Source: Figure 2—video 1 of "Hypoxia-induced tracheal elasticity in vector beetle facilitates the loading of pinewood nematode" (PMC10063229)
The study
The authors work on the pine sawyer beetle Monochamus alternatus, which carries the pinewood nematode (PWN, Bursaphelenchus xylophilus) in its tracheal system, the air-filled tubes it breathes through. They compare tracheae of adult beetles with and without nematodes, looking at oxygen level, mechanical properties, wall structure and gene expression.

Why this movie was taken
It is the nematode-free half of a preliminary pulling test; a companion movie shows a beetle with PWN. Thoracic tracheal tubes of a dissected beetle are filmed under a stereomicroscope while external force is applied to them. For related observations the adults were opened by ventral filleting about 6 days after eclosion; the paper does not say so specifically for this movie. There is a single view in ordinary light and natural colour, with no fluorescent marker or stain mentioned. The golden, shiny tubes are the tracheae. No clock or scale bar is visible in the frames supplied, and the frame interval is not stated.

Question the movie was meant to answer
How do the thoracic tracheal tubes of a beetle without nematodes respond when they are pulled?

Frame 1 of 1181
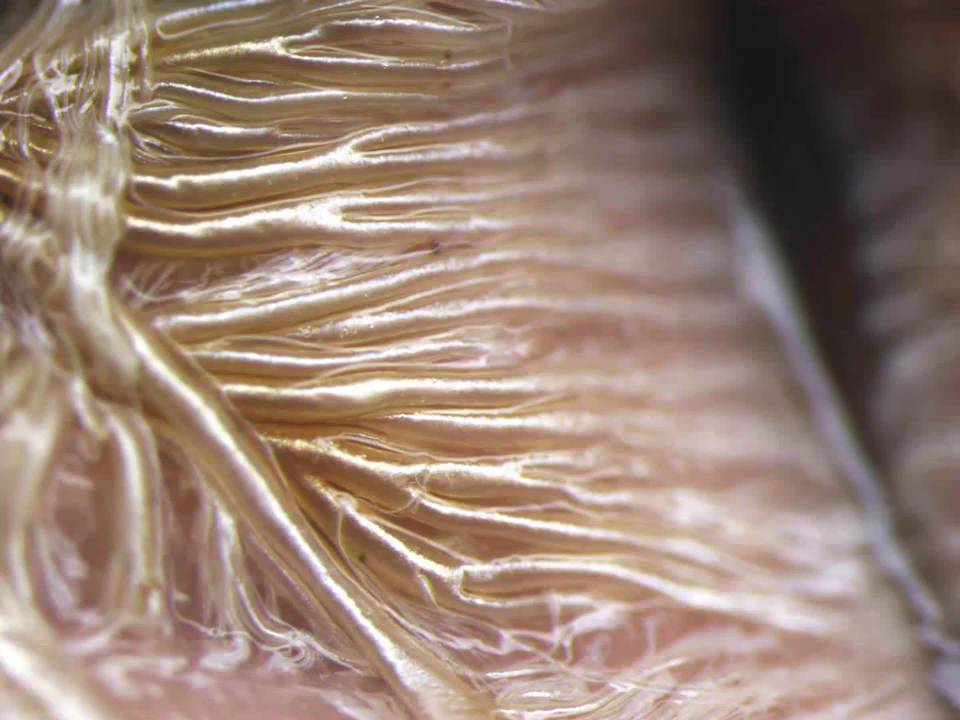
The thoracic tracheae of this beetle form an air-delivery tree. A thick trunk gives off a row of side branches that run nearly parallel, fork and thin out over pinkish tissue, probably the flight muscle they supply. In insects generally, air enters through spiracles, moves along such trunks by diffusion and body pumping, and reaches the cells through fine tracheoles. Each trachea is a single epithelial layer lining its lumen with cuticle, thickened into ring-like or spiral chitin-rich folds called taenidia. These folds keep the tube from collapsing yet let it bend and lengthen as muscles move, while the thinner cuticle between them can unfold or stretch. The pull will probe that wall: how far it extends, whether it recoils, and where it gives way.

For now the network looks intact and unloaded. The trunk and branches are rounded and continuous, and their silvery-golden sheen fits air still filling the lumens, since air behind thin cuticle reflects light strongly. Several branches follow gently wavy courses, which suggests slack to be taken up before the wall itself is strained. No instrument or broken tube is visible, though dissection may already have altered the resting tension. Individual taenidia are not resolved, so their part remains inferred.

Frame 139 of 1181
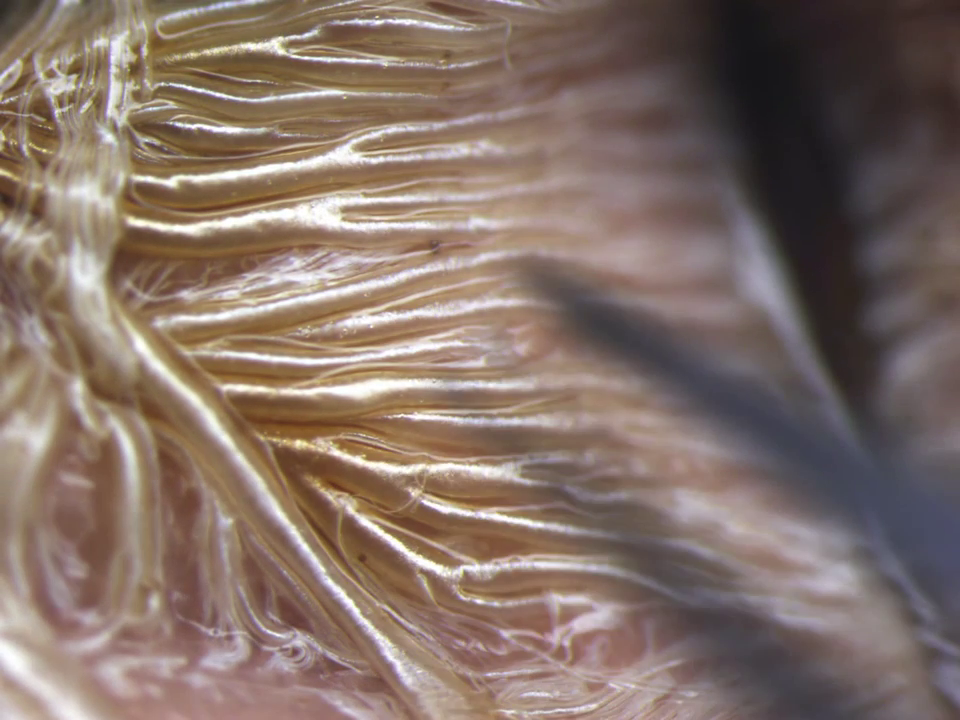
The tracheal network is still unloaded and holds its resting shape. Trunk, forks and gentle bends keep the same positions throughout. No muscle twitch or pumping movement visibly shifts the tubes, so this opened thorax gives a quiet baseline, and later displacement can be attributed mainly to the applied force.

A blurred dark instrument, probably forceps, has now arrived over the outer ends of the branches, where they thin out over the probable flight muscle. It seems to hover above the tissue, because the branches beneath neither bend, bunch together nor straighten, and their dimming there fits shading by the tool rather than air loss. If the tool grips here, the load should pass along a branch toward its junction with the trunk, first taking up the slack and only then straining the wall. Nothing yet shows how stiff or extensible that wall is.

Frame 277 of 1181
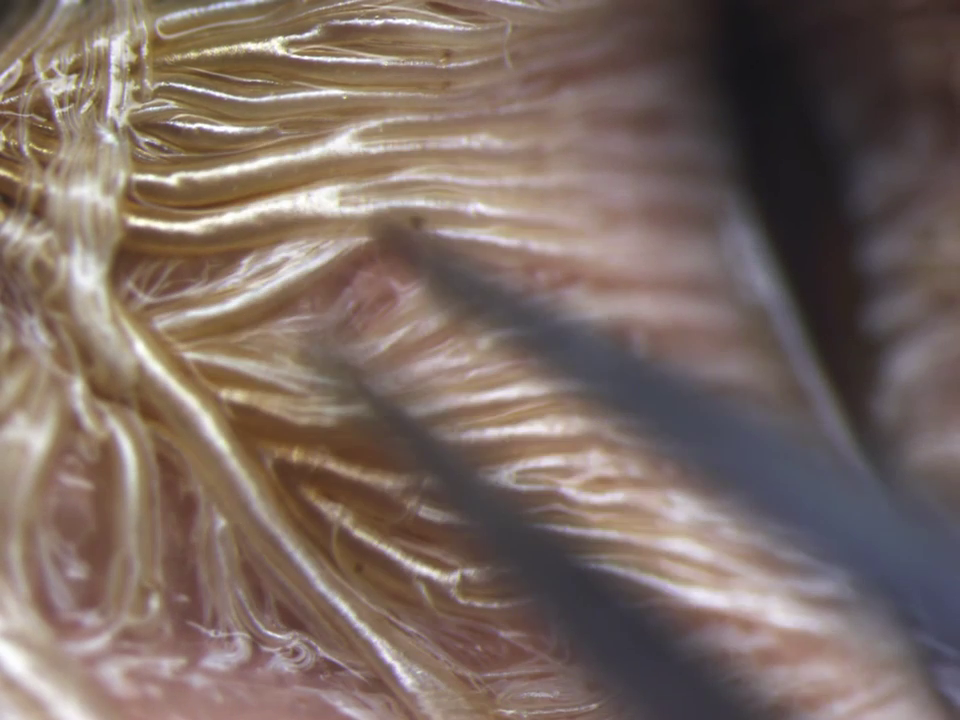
The tracheal network has now taken its first pull, and the load stays local. The forceps close on two neighbouring side branches well out along their length, far from the trunk, and lift them. Both appear to lose their outer connection at the grip at once: one is left lying with a ragged end over newly exposed pink tissue, and the other is held by a pale, blunt end. Crushing by the tips, rather than tension, could have cut them there.

The held branch is then drawn outward into a taut, pale strand, while the trunk and the branches beyond the grip do not measurably move. The junction is therefore well anchored. When the hold ends, the branch falls back and its visible length drops by about a fifth. Elastic recoil could contribute, but slack, slippage through the tips and defocus of the lifted tube prevent reading this as wall stretch. It comes to rest as a blunt stump, and a separated outer piece appears across the gap, so airflow through these branches has been interrupted. The open forceps now push back in, bending and crowding nearby branches, which still look continuous where visible.

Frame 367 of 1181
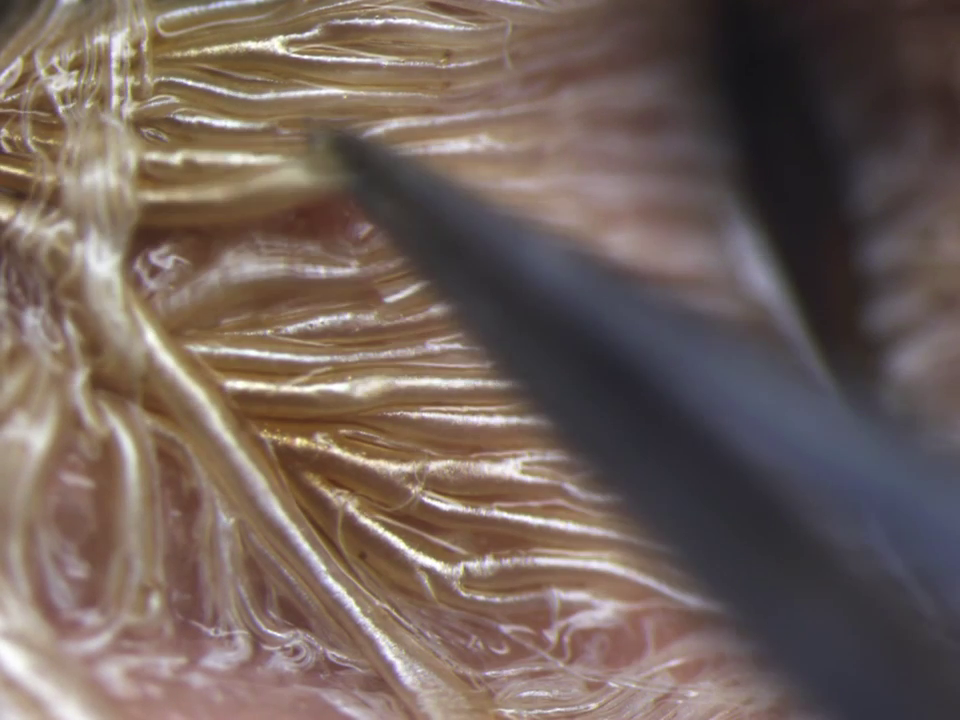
A second branch next to the earlier stumps is loaded until it breaks, and the network around it again stays anchored. The forceps close on this branch and draw it outward, and it becomes a straight, pale strand angled off the muscle. It then fails abruptly. The trunk-side part drops back with a blunt end, and a separate outer piece with a squared inner end settles beside it, so this is a severed tube and not only a lost grip. Whitish fibrous material along the stump may be torn sheath or fine tracheae.

The stump is slightly longer than the span from trunk to tips when they first closed, which taking up slack would explain, but about a third shorter than the last loaded span. Recoil, slippage, or a break inward of the grip could each account for that difference, and crushing by the tips may have weakened the wall.

The forceps now hold the neighbouring thick branch and lift it toward the next row. The trunk shifts only slightly, while the freed branch lies slack and bent below. The lower branches, crowded earlier, have returned to their former courses and regained their sheen, so they probably bent reversibly and still hold air.

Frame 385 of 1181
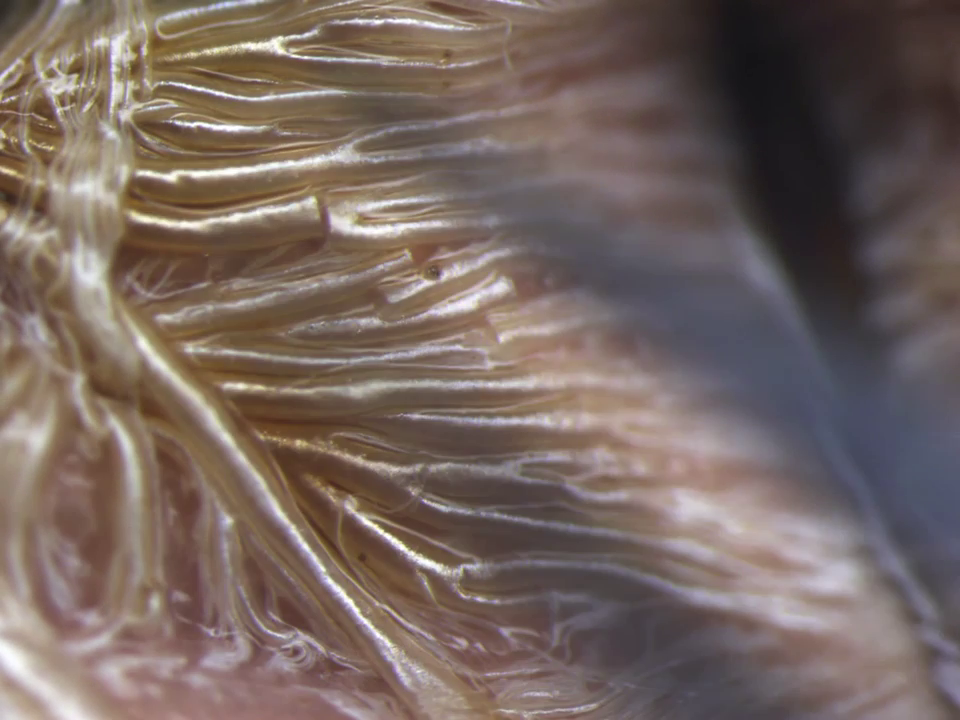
The thick branch now fails under tension, breaking straight across rather than drawing out into a long thread. The forceps pull it outward and hold it briefly while the trunk lifts slightly out of focus; the hold then ends abruptly. The trunk settles back and leaves a rounded, shiny stump with a square-cut end, and the forked outer piece comes to rest almost abutting it. The stump is about as long as the branch was from trunk to grip before the pull, so little permanent elongation remains, although slippage prevents reading stretch from the tool's travel.

A transverse break fits failure of the thin cuticle between neighbouring taenidia, but crushing by the tips could also have started it. Shape and sheen suggest the stump's wall still holds its lumen open. The branch alongside, apparently drawn with it, returns unbroken. With the tool withdrawn, the earlier pulled branches below still lie as blunt ends opposite separated outer pieces, so several neighbouring airways are now cut.

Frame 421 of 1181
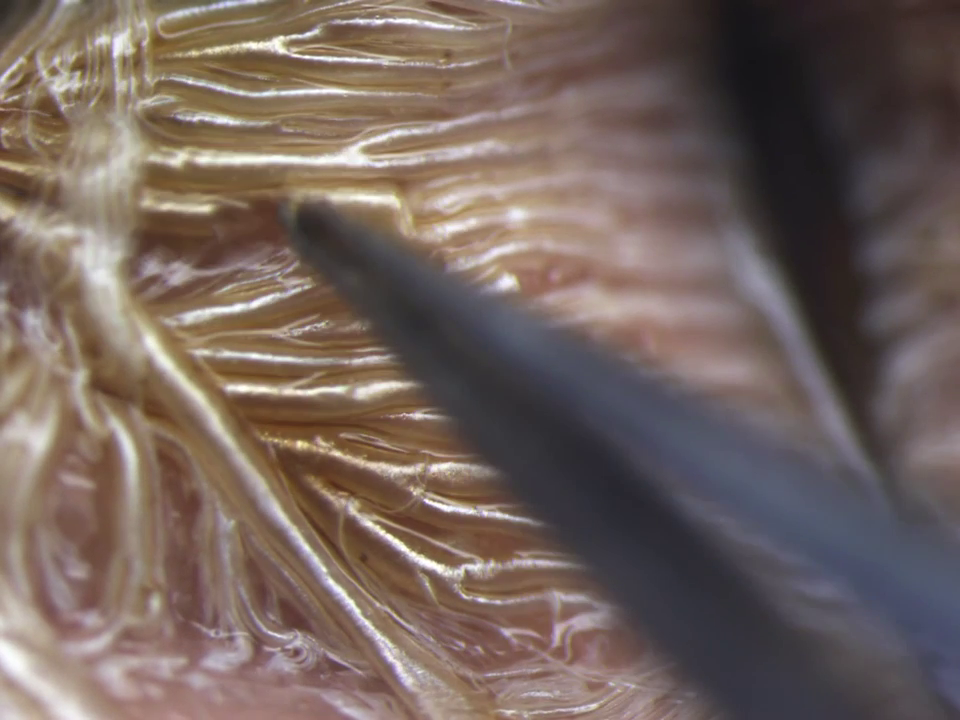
The stump of the broken branch now carries a second load, and the wall still takes tension after its outer connection is lost. The forceps straddle the stump, close closer to the trunk and draw it outward. Its square-cut end rides over the forked outer piece, advancing about as far as the tips do, so the segment beyond the grip is simply carried along, with little slip. Only the short length between grip and trunk can be strained.

The trunk shifts slightly outward and blurs, showing that force reaches the junction. By the end, a short shiny piece remains at the trunk, with a gap of pink tissue between it and the tips. The tube has probably broken again near the grip, though an out-of-focus stretched bridge could be hidden, and the trunk has not yet settled back. No long thread is visible. The carried piece keeps its tubular shape and cut edge, fitting a stiff, ring-braced wall. Lower branches stay shiny, so the damage remains local.

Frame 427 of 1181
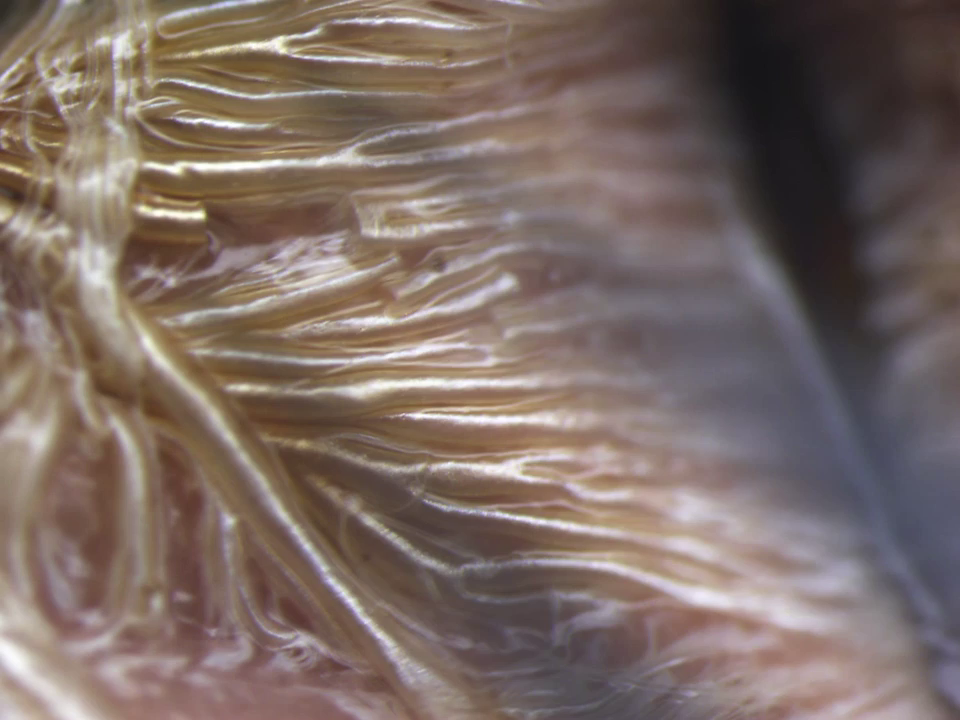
The thick branch has now lost the segment between its two breaks, leaving a short, open-looking stub at the trunk. The tube is held under load for a moment with little change, then the forceps withdraw and the carried piece goes with them. Bare pink tissue now separates the stub from the forked outer piece, with no thread across it, so the second break is confirmed. It again ends in a clean, transverse edge.

The stub looks shorter and wider than during the hold. This could be elastic recoil of a stretched, narrowed wall, which would mean separation was not yet complete then, but refocusing as the trunk settles back could look similar. Its rounded, shiny form fits stiff taenidia still propping the lumen open.

The lower branches, kinked and wrinkled beside the tool, run smoothly again. Their walls therefore tolerate bending and lengthwise compression, whereas the gripped and pulled tube snapped.

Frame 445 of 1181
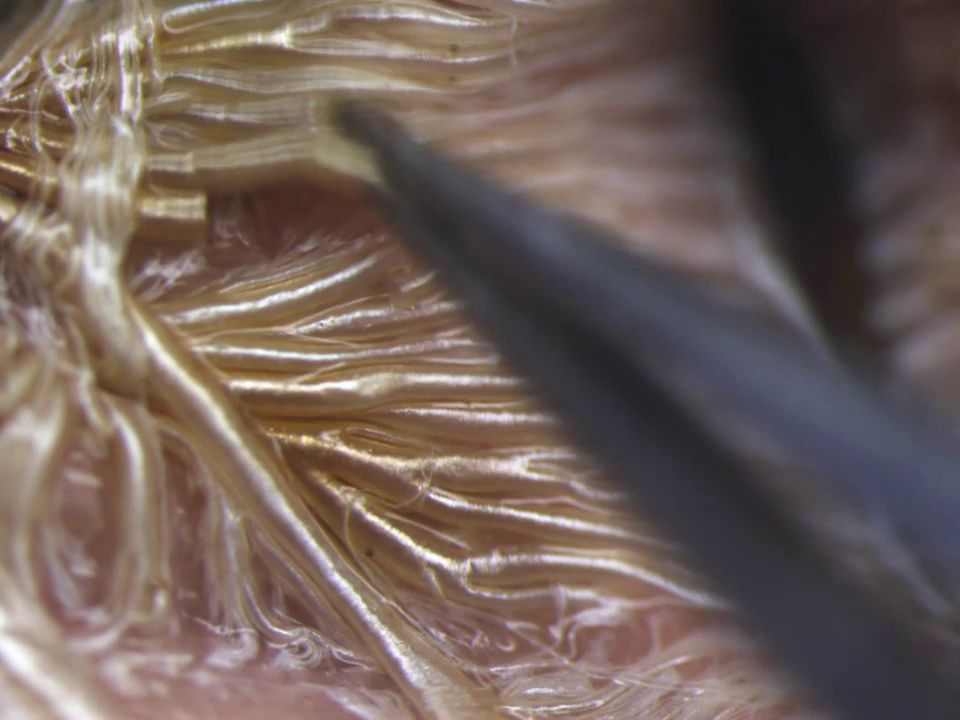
A neighbouring intact branch now takes the load, and its wall bends before it is pulled. One forceps tip first pushes this thick, forked tube sideways into a smooth curve. The tube holds that bend without collapsing or kinking, as expected if stiff taenidia keep the lumen open while the softer cuticle between them flexes. When the tips close, the tube is drawn nearly straight. The pale, broad piece at the grip is probably not this branch's own wall pinched flat: the forceps returned with something pale already on one tip, most likely the segment carried away after the last break. An adjacent branch also converges on the tips and may be caught with them.

Close to the trunk, the loaded branch shows a small crosswise step. The same step is present before the tool touches it, so it is not a crack opened by this pull; it may be where two tubes overlap or the wall changes thickness. It offers a natural mark for judging where the tube lengthens, together with the fork just beyond the tips. The earlier stub keeps its length, squared end and sheen, and the trunk barely moves, so the load remains local.

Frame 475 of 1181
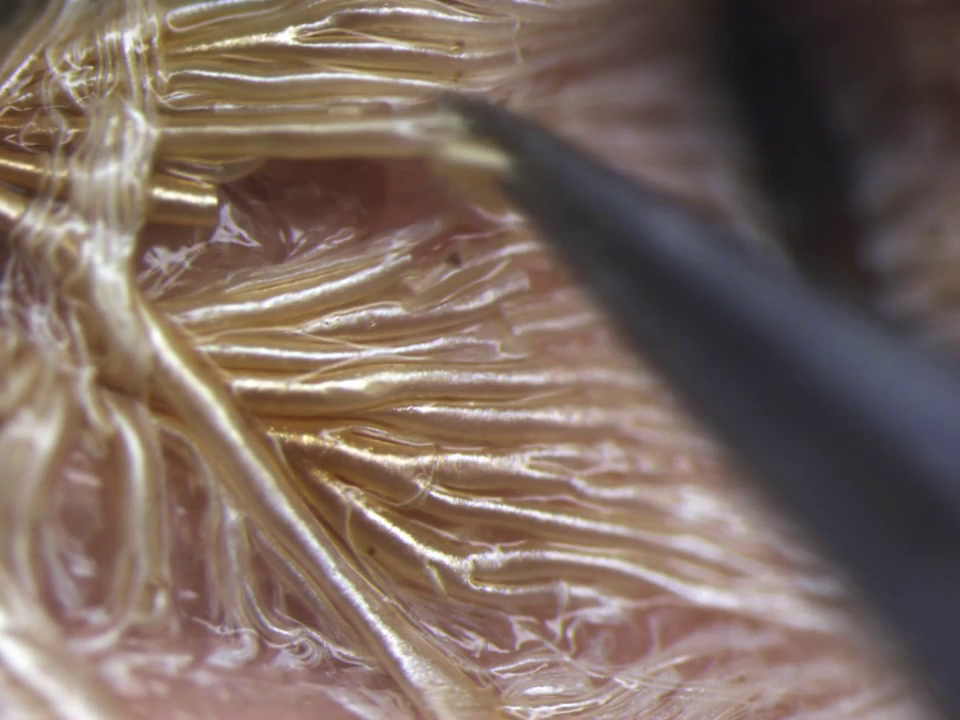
The loaded branch now carries tension right back to the trunk without visibly snapping. The forceps first lift it, ease back briefly, then draw it farther outward. By the end it forms a straight, shiny tube bridging exposed pink tissue. Trunk and earlier stub shift slightly outward together, so some force reaches the junction, but the anchorage holds.

The visible span from trunk to grip grows by more than half, far beyond the trunk's shift, but most of this is not wall stretch. What looks like the branch's fork, which lay just beyond the tips when they closed, now lies on the trunk side of them, so the tube has slid through the grip or been regripped. The distance from trunk to fork has grown by less than a fifth. The crosswise step near the trunk also moved a little outward before straightening hid it, so slack or hidden length is probably being drawn from the trunk end; unfolding of the cuticle between taenidia could add to it.

The pale, blunt piece beside the tips has travelled with them since before this branch was gripped, so it says nothing about whether the branch has broken. The lower branches keep their courses and sheen.

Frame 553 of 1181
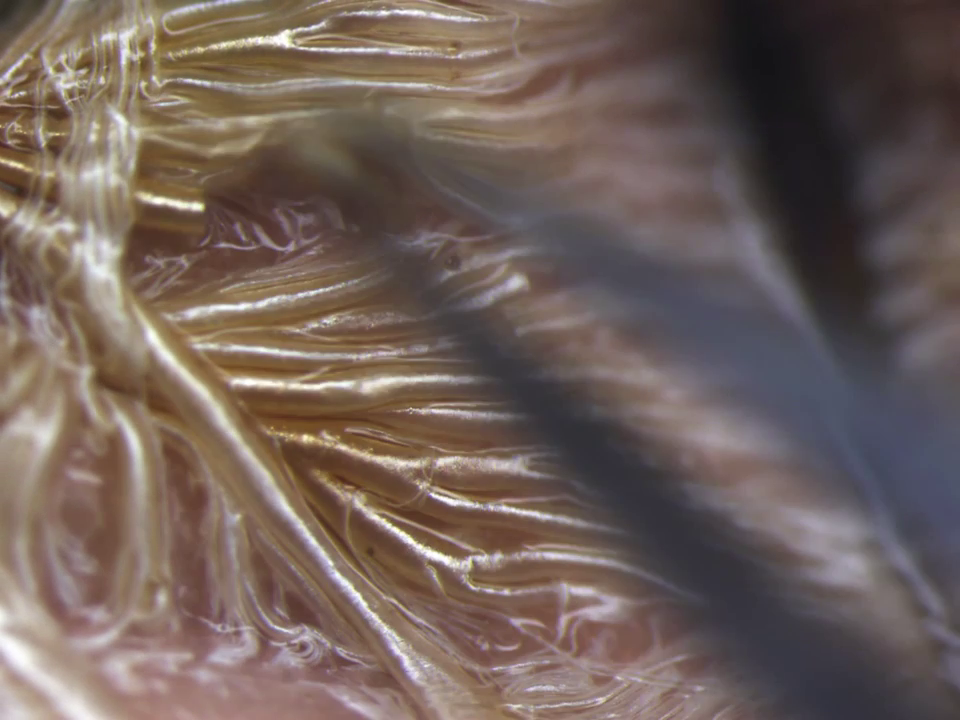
The loaded branch goes through repeated pulls and releases and then snaps. The forceps draw it outward, ease back, draw it farther still and ease again, and the visible trunk-to-tips span nearly doubles between the slackest and most extended positions while trunk and stub shift only slightly. The crosswise step shows where much of this length appears: its distance from the trunk is roughly three times the resting value during one pull and falls by about a third on easing. So large and partly reversible a change beside the trunk fits hidden tube paying out from beneath the trunk and sliding back, better than stretching of the wall, though local stretch there cannot be excluded.

On the next outward stroke the branch gives way abruptly. The forceps keep a pale, frayed outer bundle for a moment, which then springs back as a fan of thin tubes over the muscle. The trunk-side part settles as a straight, shiny stump with a square-cut end. From step to cut end it is as long, within a few percent, as step to fork was before the pull. The break probably lies close to that fork, so this length of wall kept no visible permanent elongation. The forceps then return open over the stump and bend it aside.

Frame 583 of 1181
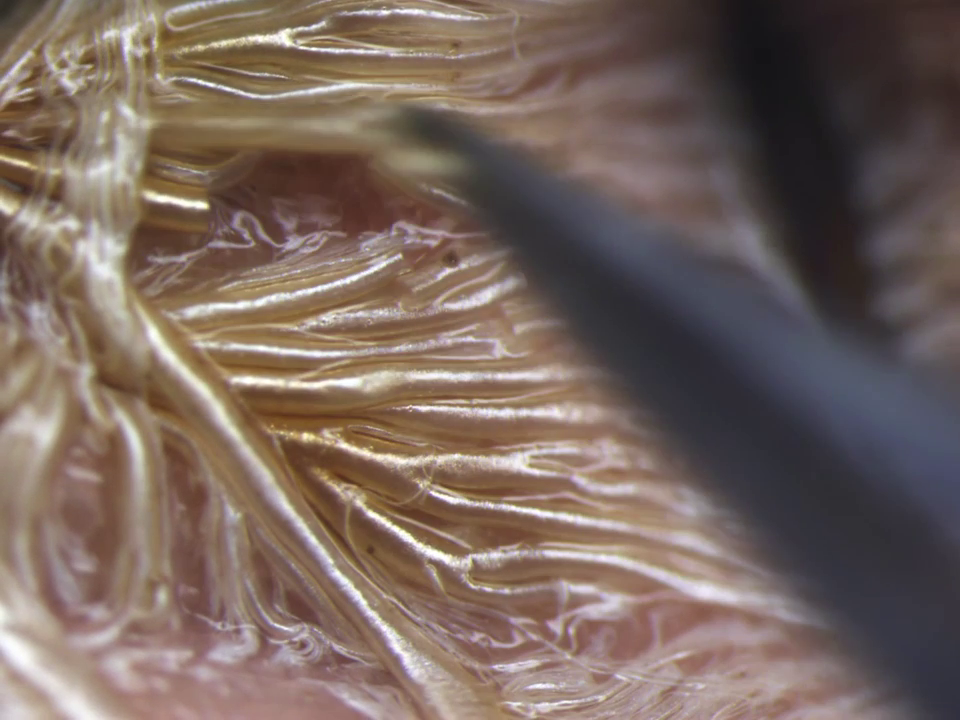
The stump of the broken branch is now picked up and loaded again. As the open forceps come into focus, the stump lies bent aside and slack, with dark reddish tissue separating it from the fan of outer tubes, so its outer connection is gone while its attachment at the trunk survived the earlier strokes. A thinner tube alongside also appears to end bluntly at the same gap, so more than one airway may have failed there. The pale, blunt piece between the tips is probably still the carried fragment and not this stump's end.

The forceps move inward, close and pull outward. The bent stump straightens, smoothly and without collapse, and its visible span grows by roughly half or more. It only reaches about the length the stump had when it lay straight and unloaded after the break, so straightening explains the gain and no wall stretch is needed. The golden tubes also seem to continue beneath the pale trunk bundle, which makes it plausible that hidden length slides out there under stronger pulls. The older square-cut stub barely moves, and no new break is visible.

